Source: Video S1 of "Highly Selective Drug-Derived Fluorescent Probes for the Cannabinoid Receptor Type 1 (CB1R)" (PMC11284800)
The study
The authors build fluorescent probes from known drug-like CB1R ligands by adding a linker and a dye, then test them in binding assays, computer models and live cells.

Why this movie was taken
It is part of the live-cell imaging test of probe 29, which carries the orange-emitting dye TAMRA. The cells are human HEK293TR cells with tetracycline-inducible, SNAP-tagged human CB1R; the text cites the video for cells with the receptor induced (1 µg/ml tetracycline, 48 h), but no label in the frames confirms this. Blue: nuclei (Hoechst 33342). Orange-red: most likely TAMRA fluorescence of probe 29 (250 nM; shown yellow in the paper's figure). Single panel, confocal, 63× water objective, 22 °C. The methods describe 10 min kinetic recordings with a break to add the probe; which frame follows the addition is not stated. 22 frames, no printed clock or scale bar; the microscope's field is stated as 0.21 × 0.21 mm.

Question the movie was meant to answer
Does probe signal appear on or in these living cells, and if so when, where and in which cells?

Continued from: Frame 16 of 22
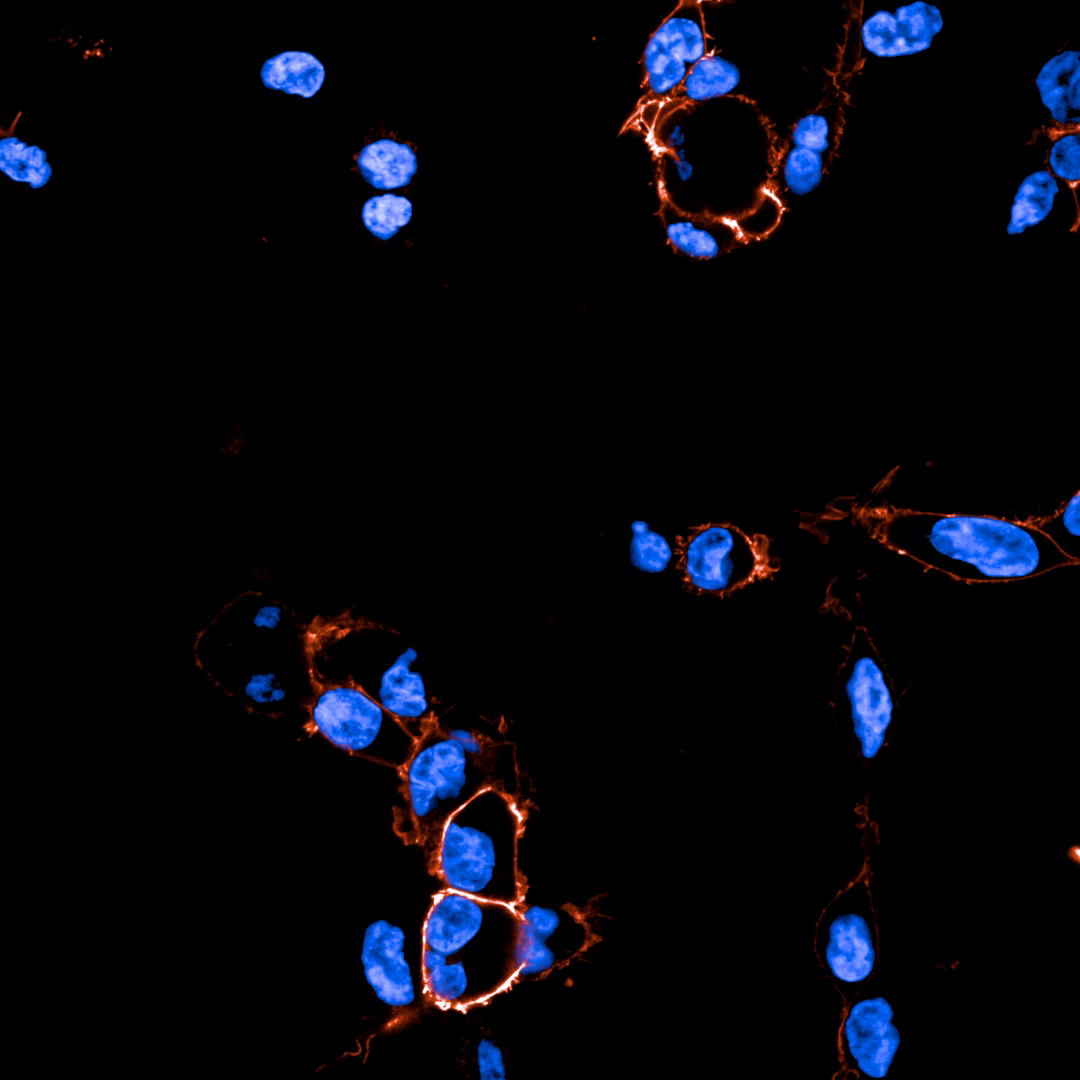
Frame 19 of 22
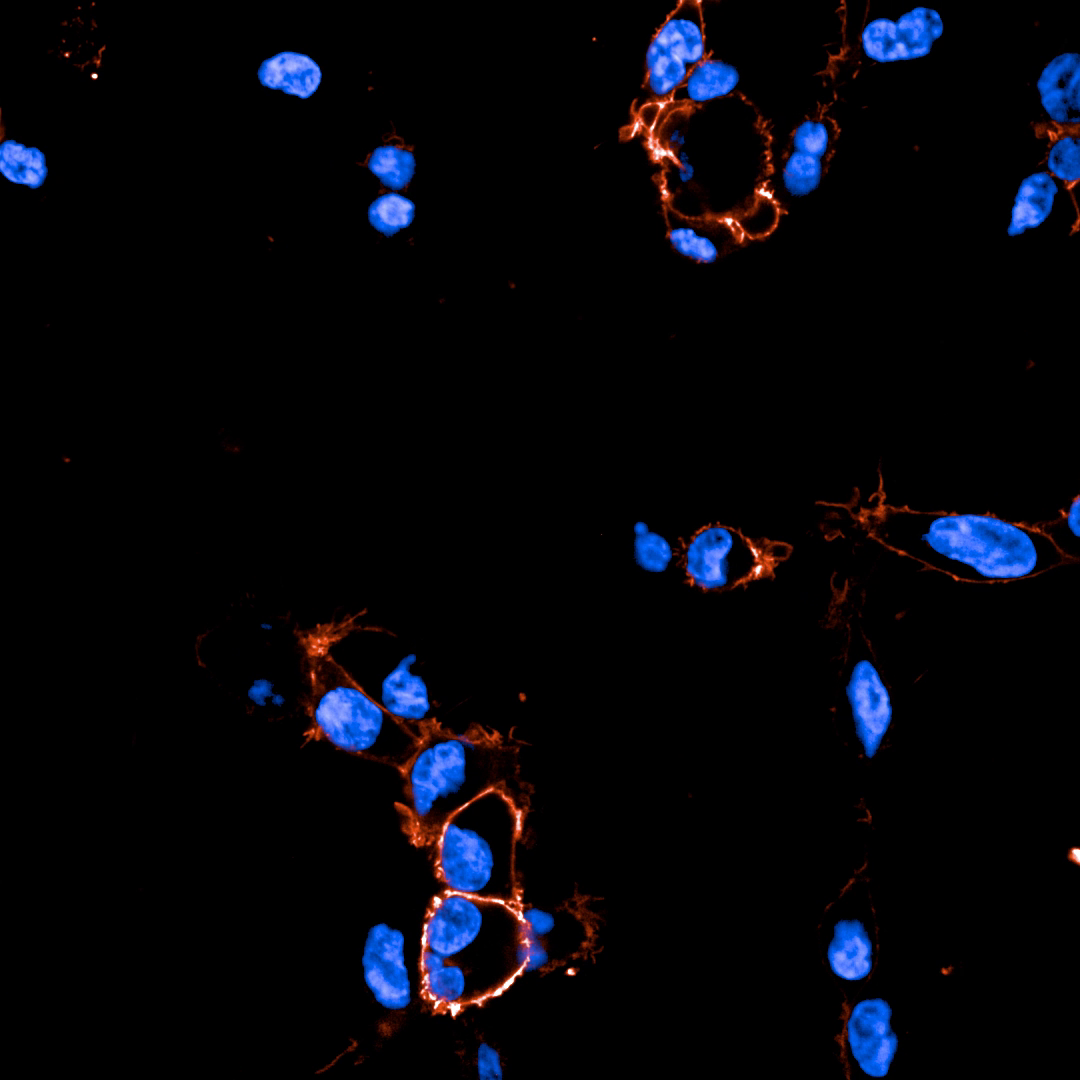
Probe 29 stays on the plasma membrane, but several weaker outlines fade, most likely because the optical section now cuts the cells at a different level. Around the chromatin fragments, the upper fragment nearly disappears as the thin border breaks up; the lower-right borders thin while their nuclei also change section. Hoechst and TAMRA changing together argues against probe dissociation or bleaching alone, as does the still-intense contact between the bright pair. These borders can no longer be used to judge equilibrium.

Surface remodelling continues. The kidney-shaped-nucleus cell's compact fringe extends into projections and another small loop, while the spikes beside the large elongated nucleus shorten and curl, probably through actin turnover. Borders of the large upper cell and lower bright cell look more beaded; microvilli or folds cut across are likely, although receptor clustering is possible.

The punctate patch above the leftmost cell opens into a cell-sized scatter of dots and short branched filaments, still without a nucleus. That pattern fits the grazed surface or attachment side of a labelled cell or fragment better than endosomes. Within the outlined cells no clear internal puncta appear. The upper-left cell without any fringe stays dark, and the one beside the bright pair nearly so.

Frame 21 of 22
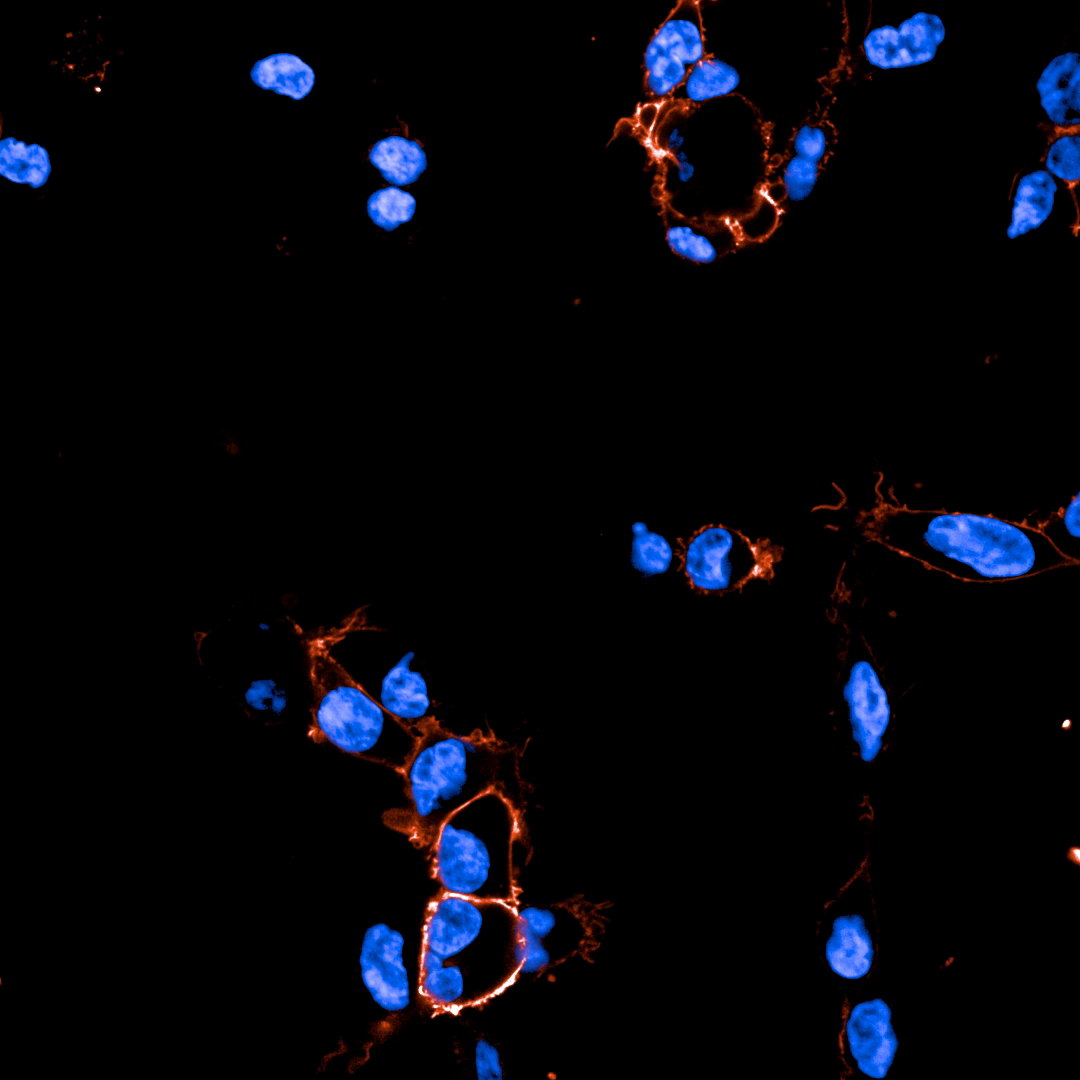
Probe 29 remains at the cell surface, and the main change is continued reshaping of the membrane carrying it. The kidney-shaped-nucleus cell folds its small loop back into a compact, ruffled fringe, again with no labelled vesicle passing inward. Beside the large elongated nucleus, projections thin into separate wavy filaments, probably flexible filopodia or retraction fibres. The lower cluster extends a rounded, more evenly labelled lobe from its side; this could be a bleb or a thin sheet cut nearly face-on.

The large upper cell sends out a hooked process, and small ring-like profiles appear along its beaded borders. Their position at the edge favours folds or blebs over endosomes, though one optical section cannot exclude vesicles just beneath the membrane. The nucleus-free punctate patch above the leftmost cell keeps its arrangement, so it has probably settled onto the substrate.

The bright contact persists, giving no sign of major probe loss. The cell beside the kidney-shaped-nucleus cell has no clear outline despite sharing its local bath, which fits unequal accessible receptor better than poor probe delivery.

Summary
CB1R is a Gi/o-coupled receptor whose lipid-accessible pocket should let a TAMRA-bearing ligand mark the membranes that display it. In frame 1, Hoechst shows the nuclei, but cell surfaces carry almost no probe signal. Probe 29 first outlines a few cells in frame 2. The outlines strengthen through frames 4–7, and fainter cells appear around frame 7. Unsaturated outlines reach about half their final displayed brightness by frames 5–6; lower-right ones flatten from about frame 8 and the large elongated cell's by frame 10. Little gain follows to frame 16, suggesting near-equilibrium binding, although saturation, bleaching and focus limit that reading. Weak outlines break up by frame 19 as their nuclei also change in section, so this is probably not probe loss.

Throughout, label stays at the plasma membrane, strongest in a lower pair of cells and their shared contact. The labelled surface ruffles, loops and extends filaments, probably through actin turnover. With no clock, I can give only frame times; frame 22 repeats frame 21, so if the 21 distinct frames span the stated 10 min recording without the break, each interval is roughly half a minute.

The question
Yes, probe signal appears on living cells: it is first clear in frame 2, rises through frames 4–10 and persists to frame 21. It lies mainly along the plasma membrane, including contacts and fine projections. Cytoplasm and nuclei of outlined cells stay largely dark, with no clear internal puncta. The only punctate patch appears abruptly at frame 16 above the leftmost cell, without a nucleus or outline, so it is not evidence of internalisation. Many cells become labelled, but very unequally. One upper-left isolated cell and the one beside the kidney-shaped-nucleus cell still lack clear outlines at frame 21; the leftmost cell shows a distinct labelled sheet only from about frame 13.

The movie answers when, where and in which cells fairly clearly, within one optical section and without an exact addition time. It answers CB1R specificity only partly: unequal labelling fits receptor binding, but no receptor marker, uninduced cells or competitor is shown.

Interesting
1. Neighbouring cells differ sharply in label (frames 10–21). This could reflect uneven induction, receptor held inside, or lost expression. I am confident of the difference, not its cause. Labelling the SNAP tag with a spectrally distinct, membrane-impermeant dye, before and after permeabilisation, would compare surface and total receptor with probe.

2. Labelled fans become loops, spikes and wavy filaments beside the large elongated and kidney-shaped nuclei (frames 10–21). This could be ordinary actin-driven movement or a ligand response. Reshaping is clear; a link to CB1R is speculative, because membranes were invisible before labelling. Imaging a membrane or actin marker before and after probe or vehicle, with a CB1R antagonist and actin inhibitors, would test it.

3. One outline in the bright pair encloses more than one nuclear profile, and the thin-bordered cell holds two chromatin fragments that stay about 14 µm apart (frames 10–16). They could be multinucleate cells, failed divisions or lobed nuclei cut twice. I am moderately sure of shared outlines, unsure of cause. Z-stacks with a lamin marker and longer imaging would distinguish these.

